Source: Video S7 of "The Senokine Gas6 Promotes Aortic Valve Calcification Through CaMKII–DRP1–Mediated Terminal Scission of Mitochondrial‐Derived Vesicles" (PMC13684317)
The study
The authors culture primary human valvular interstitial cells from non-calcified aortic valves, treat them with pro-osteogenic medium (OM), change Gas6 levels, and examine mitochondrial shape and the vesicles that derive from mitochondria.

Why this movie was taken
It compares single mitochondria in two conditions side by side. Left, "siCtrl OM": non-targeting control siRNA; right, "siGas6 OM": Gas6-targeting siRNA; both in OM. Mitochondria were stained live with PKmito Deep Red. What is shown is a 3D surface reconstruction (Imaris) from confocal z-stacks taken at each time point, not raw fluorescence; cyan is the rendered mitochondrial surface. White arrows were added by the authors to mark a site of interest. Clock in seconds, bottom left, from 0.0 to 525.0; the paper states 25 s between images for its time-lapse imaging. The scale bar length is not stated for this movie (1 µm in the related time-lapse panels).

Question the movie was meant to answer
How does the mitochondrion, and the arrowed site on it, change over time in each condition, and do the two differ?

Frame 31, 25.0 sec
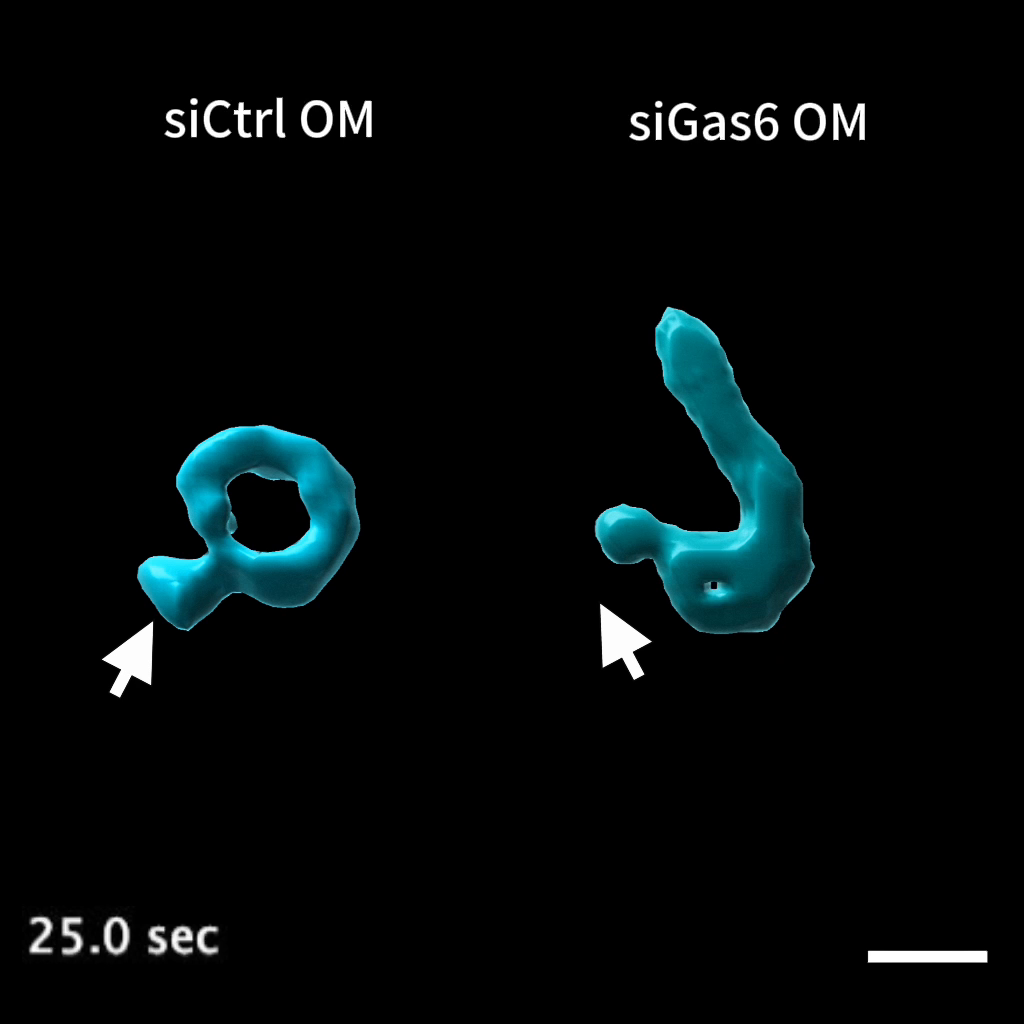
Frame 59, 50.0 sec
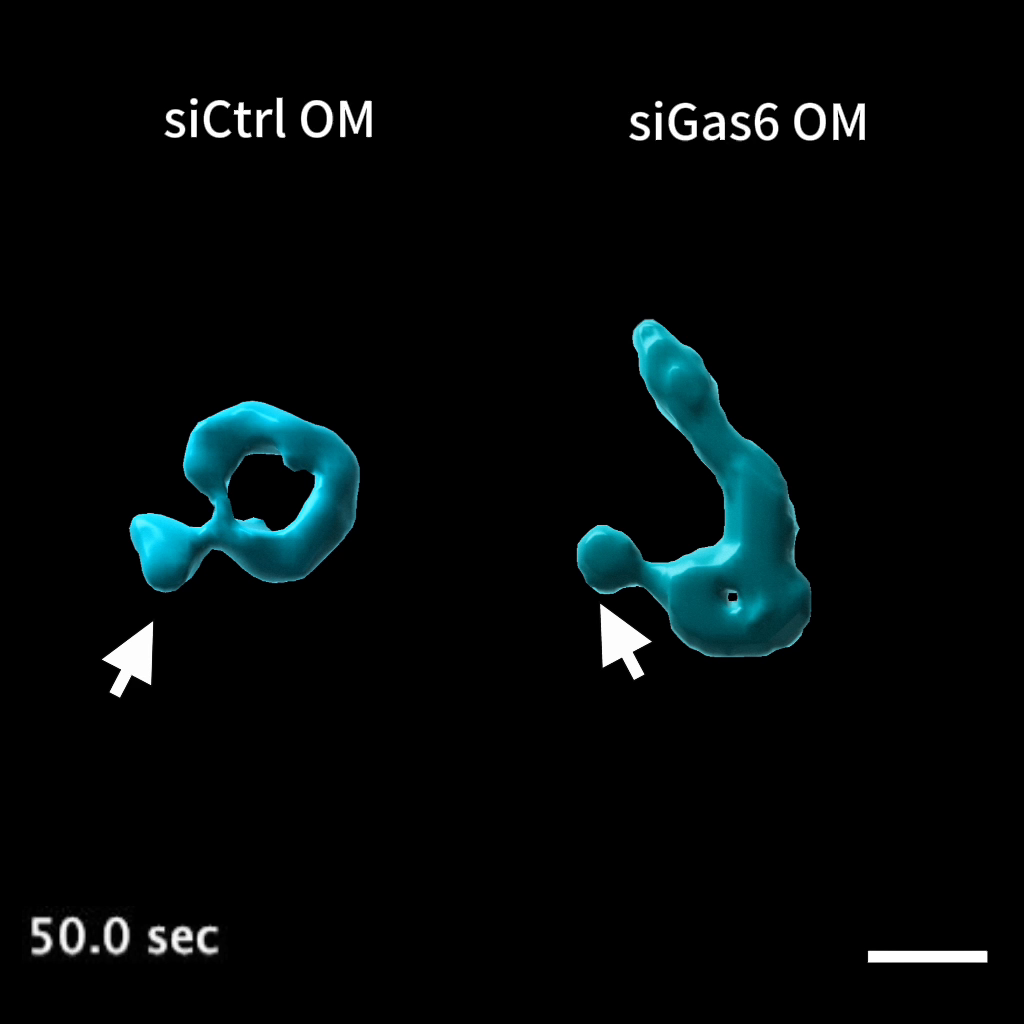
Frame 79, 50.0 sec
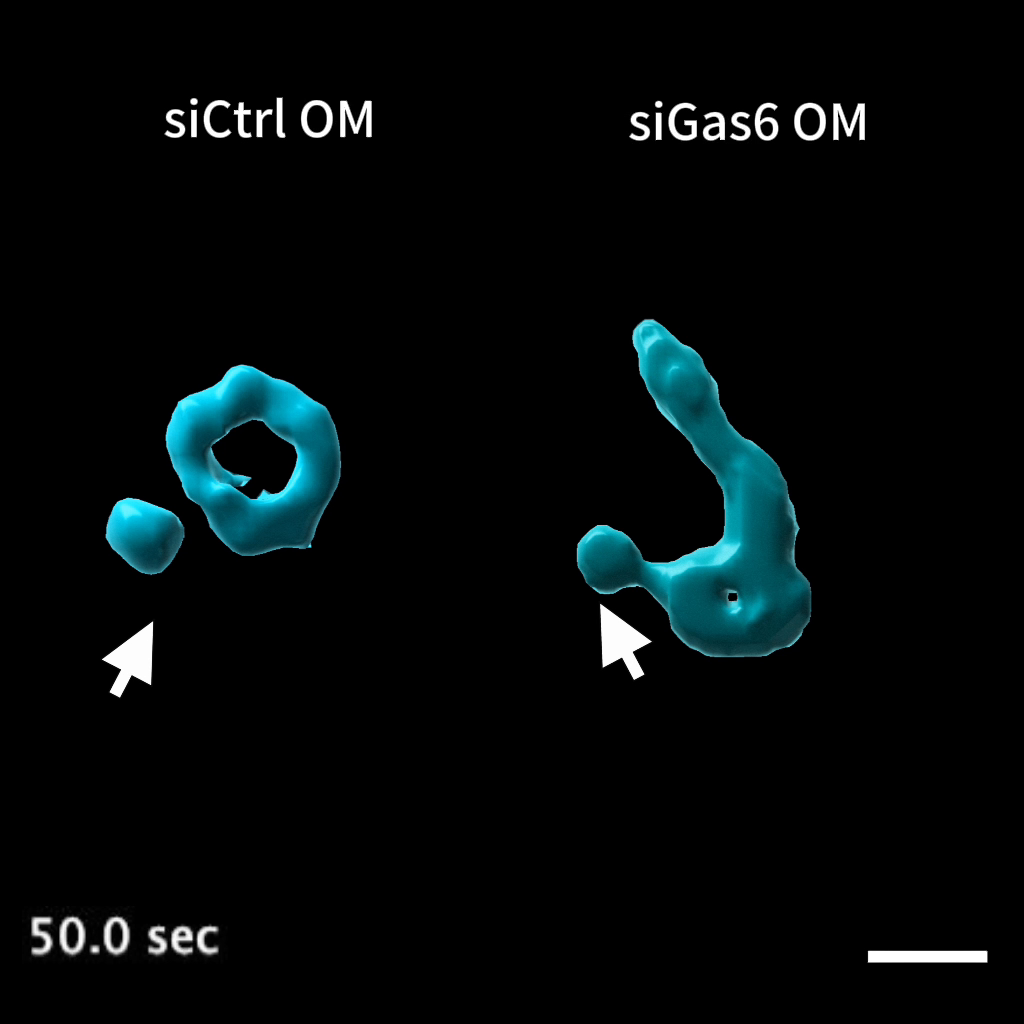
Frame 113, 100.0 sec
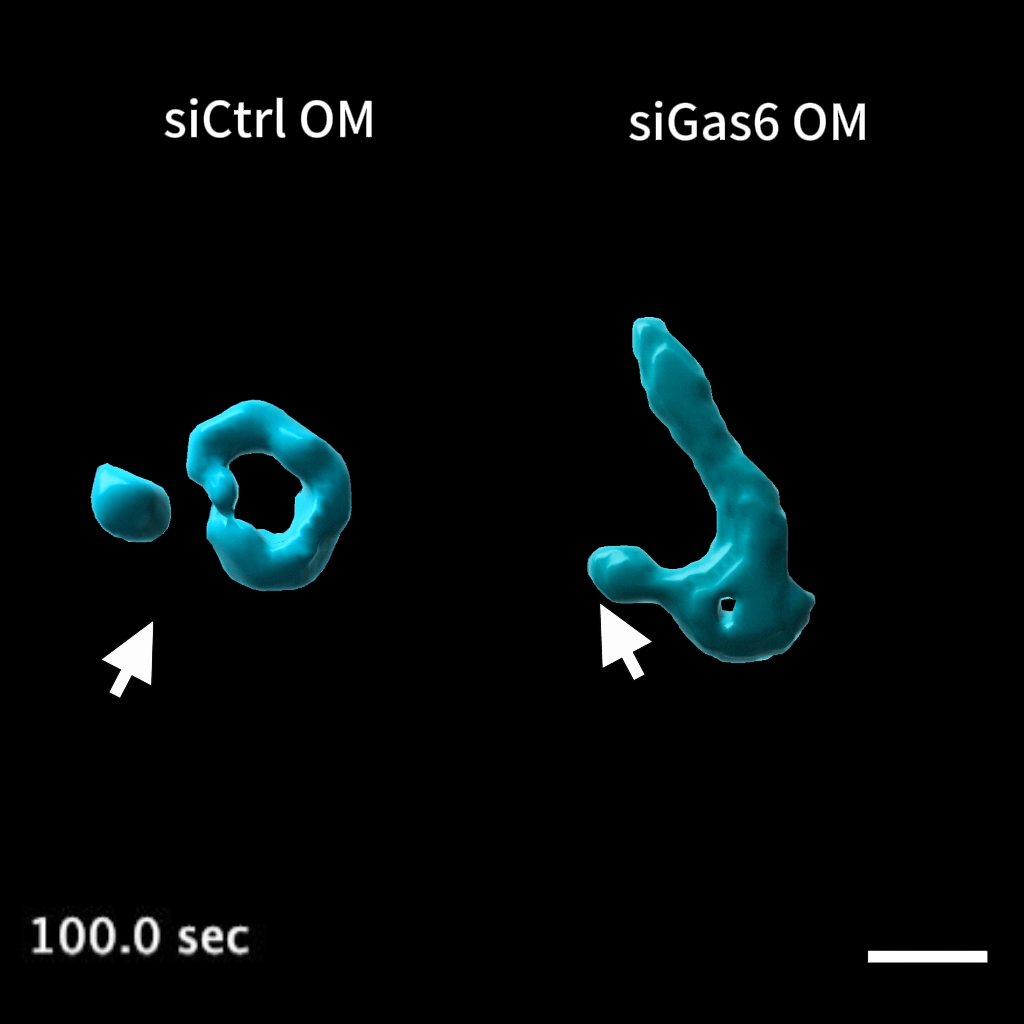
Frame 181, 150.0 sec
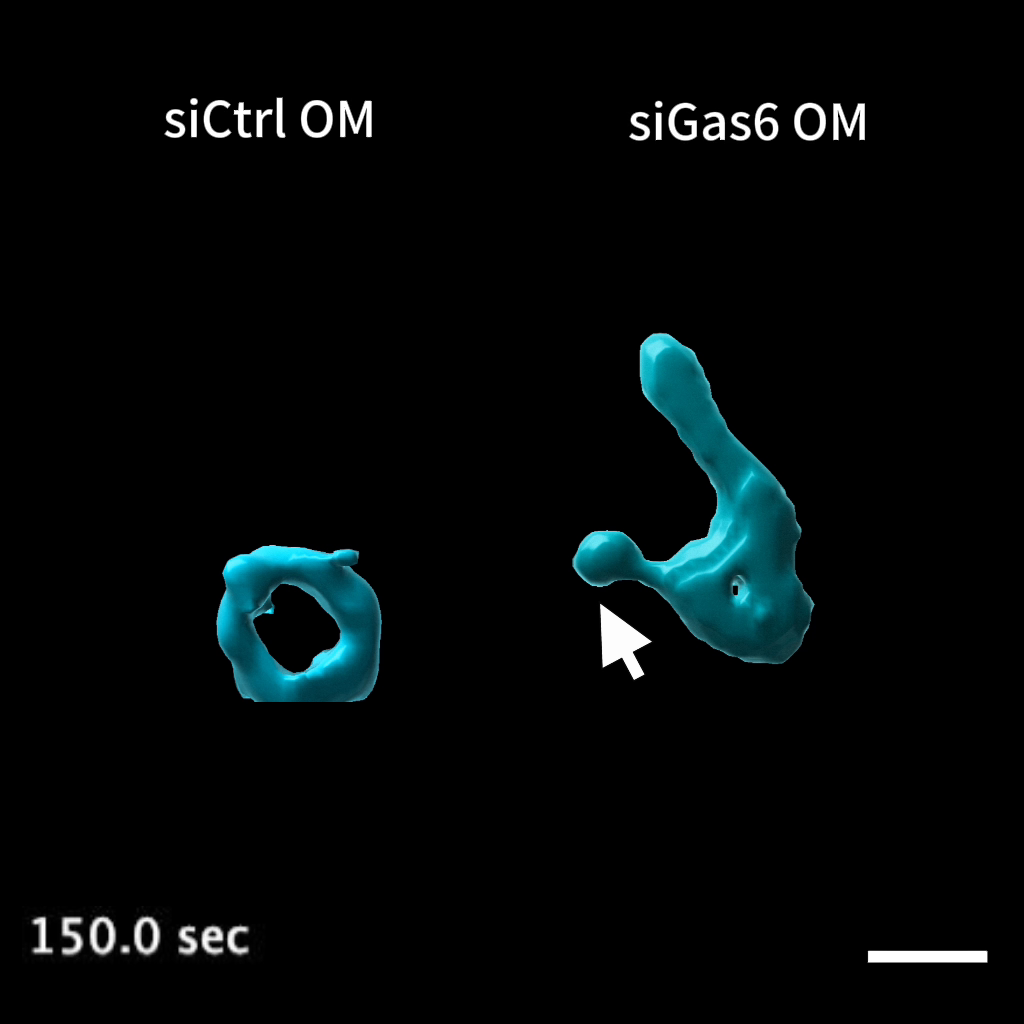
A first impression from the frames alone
The released piece stays opposite the pinched limb, as if still linked or held by a shared contact. Seen: before release, the thinnest part of the ring is the limb beside the lobe (frames 56-59). After release that limb refills (frame 79). By frame 112 the piece lies further round the ring, and a beaded, almost broken limb again sits directly opposite it. Inference: if the piece diffused freely and the pinch was a fixed ring site, they would not have to stay in register. Rotation of both together through a tether too thin or dim to render would explain it. So would one ER tubule or actin structure touching both. Either would also make the apparent rejoining at 125 s easy. The sample is only two surface states, so chance alignment is possible.

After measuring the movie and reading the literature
"Released" mitochondrial bud is joined again at 125 seconds
In one control cell, a bud that seems to have broken off a ring-shaped mitochondrion appears joined to it again within 50 s of the first gap, so the gap does not prove final release; its lining up with the thin side of the ring is about what chance would give.

The tests that would decide this, an outer-membrane label and ER or actin channels at faster sampling, cannot be run on these files. The alignment test that could be run came out against the reader's main point.

In the surface movie, the limb beside the lobe is thinnest before separation, the ring is nearly even at 75 s with no match, and a thin limb faces the piece at 100 s (195 against 185 degrees). That is one of two states after separation, in one event. In Video S5, the fluorescence of the same event, the dimmest segment falls on that side in 36-57% of 14 comparison frames. The match is about a coin toss. Piece and ring also turn in opposite directions between 75 and 100 s. No shared tether or contact is needed, though none is excluded.

The suspicion that the piece was not truly free has better support. In S5 the neck signal drops from 102 at 50 s to 2 and 0, then returns to 116 at 125 s, and the bud is drawn in from about 1.20 to 0.93 um. The surface movie does not show this: its left panel holds the 100 s surface through the 125 s slot. Why is unknown. Someone watching only the rendering sees detachment, then disappearance.

Across S5, S6, S8 and S9, 4 of 5 buds with a clean gap are later joined, in 7 of 8 gap runs. The Mdivi-1 movie supplies five of the seven, so this is few mitochondria, not a rate. One run there begins with a piece not seen attached. The S8 bud does not rejoin before the movie ends, which counts against any general rule; a second S5 piece at 450 s is gone by 475 s with no rejoining shown. The S6 gap is one frame and could be out of plane; matching its surface states to time failed.

What is seen is loss and return of signal from one dye. Whether a thin neck persisted, or division was followed by fusion, is untested, as are the piece's identity between frames and its fate after 125 s. The source describes this event as completed release and counted buds seen to separate in consecutive frames. Its figures could not be opened. Fission followed by fusion is already known (PMC3359327), as are reversible matrix constrictions (PMC5472732). What remains new is small: the same behaviour in donut buds scored as released or tethered vesicles. It does not overturn the paper's group counts.

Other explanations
1. Shared ER/actin contact holding bud and pinch together (the reader's idea): about 10%. For: ER nodes host fission and fusion machinery (PMC9725753). Against: 1 of 2 post-separation states in register, about even chance, no ER/actin channel.
2. Rigid rotation of both through a tether: about 5%. Against: opposite turns from 75 to 100 s.
3. Complete scission, then contact or overlap below resolution at 125 s: about 20%. For: a single dye, 25 s sampling, and no 125 s surface to check in 3D. Against: a broad bridge at 116 and the bud drawn in by 0.27 um.
4. 'Almost broken' limb is partly surface thresholding: likely. In fluorescence the limb is dim (65 of 255) but continuous at 100 s.
5. For S6 only, the 400 s gap could be out of plane. The bud surface is whole in all 20 frames sampled, but the attempt to match surface states to S6 times failed (overlap about 0.6, no correct ordering).
Rivals 4 and 5 can coexist with the others.

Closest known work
Nearest: PMC3359327 (opened): fission followed by fusion was the most frequent sequential pattern in HeLa and MEF at 15-20 s sampling; one example splits at 45 s and re-fuses at 60 s. Same: short separation, then joining. Left as new: the same in buds on donut mitochondria that a paper scores as released or tethered MDVs.
PMC5472732 (opened): reversible matrix constriction independent of the outer membrane, potentiated by Drp1 inhibition. Same: a matrix gap need not be division. Differs: beads along neuronal tubules.
PMC10998583 (opened): 18.95% of tubulations lack matrix. Same: a neck could be invisible to a matrix dye. Differs: tubules; no donut rejoining in the passages read.
PMC9725753 (opened): ER nodes for fission and fusion. Differs: no donut buds in the passages read.
PMC11371665 (search opening only): osteoblast donuts make MDVs.

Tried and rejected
Register as evidence of a shared contact: rejected, chance 36-57%. Rigid co-rotation: rejected. Hidden bridge at 75-100 s: none at 4x gain. S9 right-piece gaps hold at all four thresholds (5-40) for the runs at 25-50, 125-175, 300 and 350-425 s; left gap at 100 s holds at all, at 75 s too; later left gaps depend on threshold and were not counted. S8 lower bud: neck 70, 22, 18, 4, 20, 54 at 325-450 s, never clean, not counted. S6 early neck points may be mis-tracked, 475 s was on the body; the 400 s gap was checked by eye at 4x gain, with a bridge back at 425 s. Claim that the siGas6 surface hides the 400 s gap: withdrawn, timing match failed.

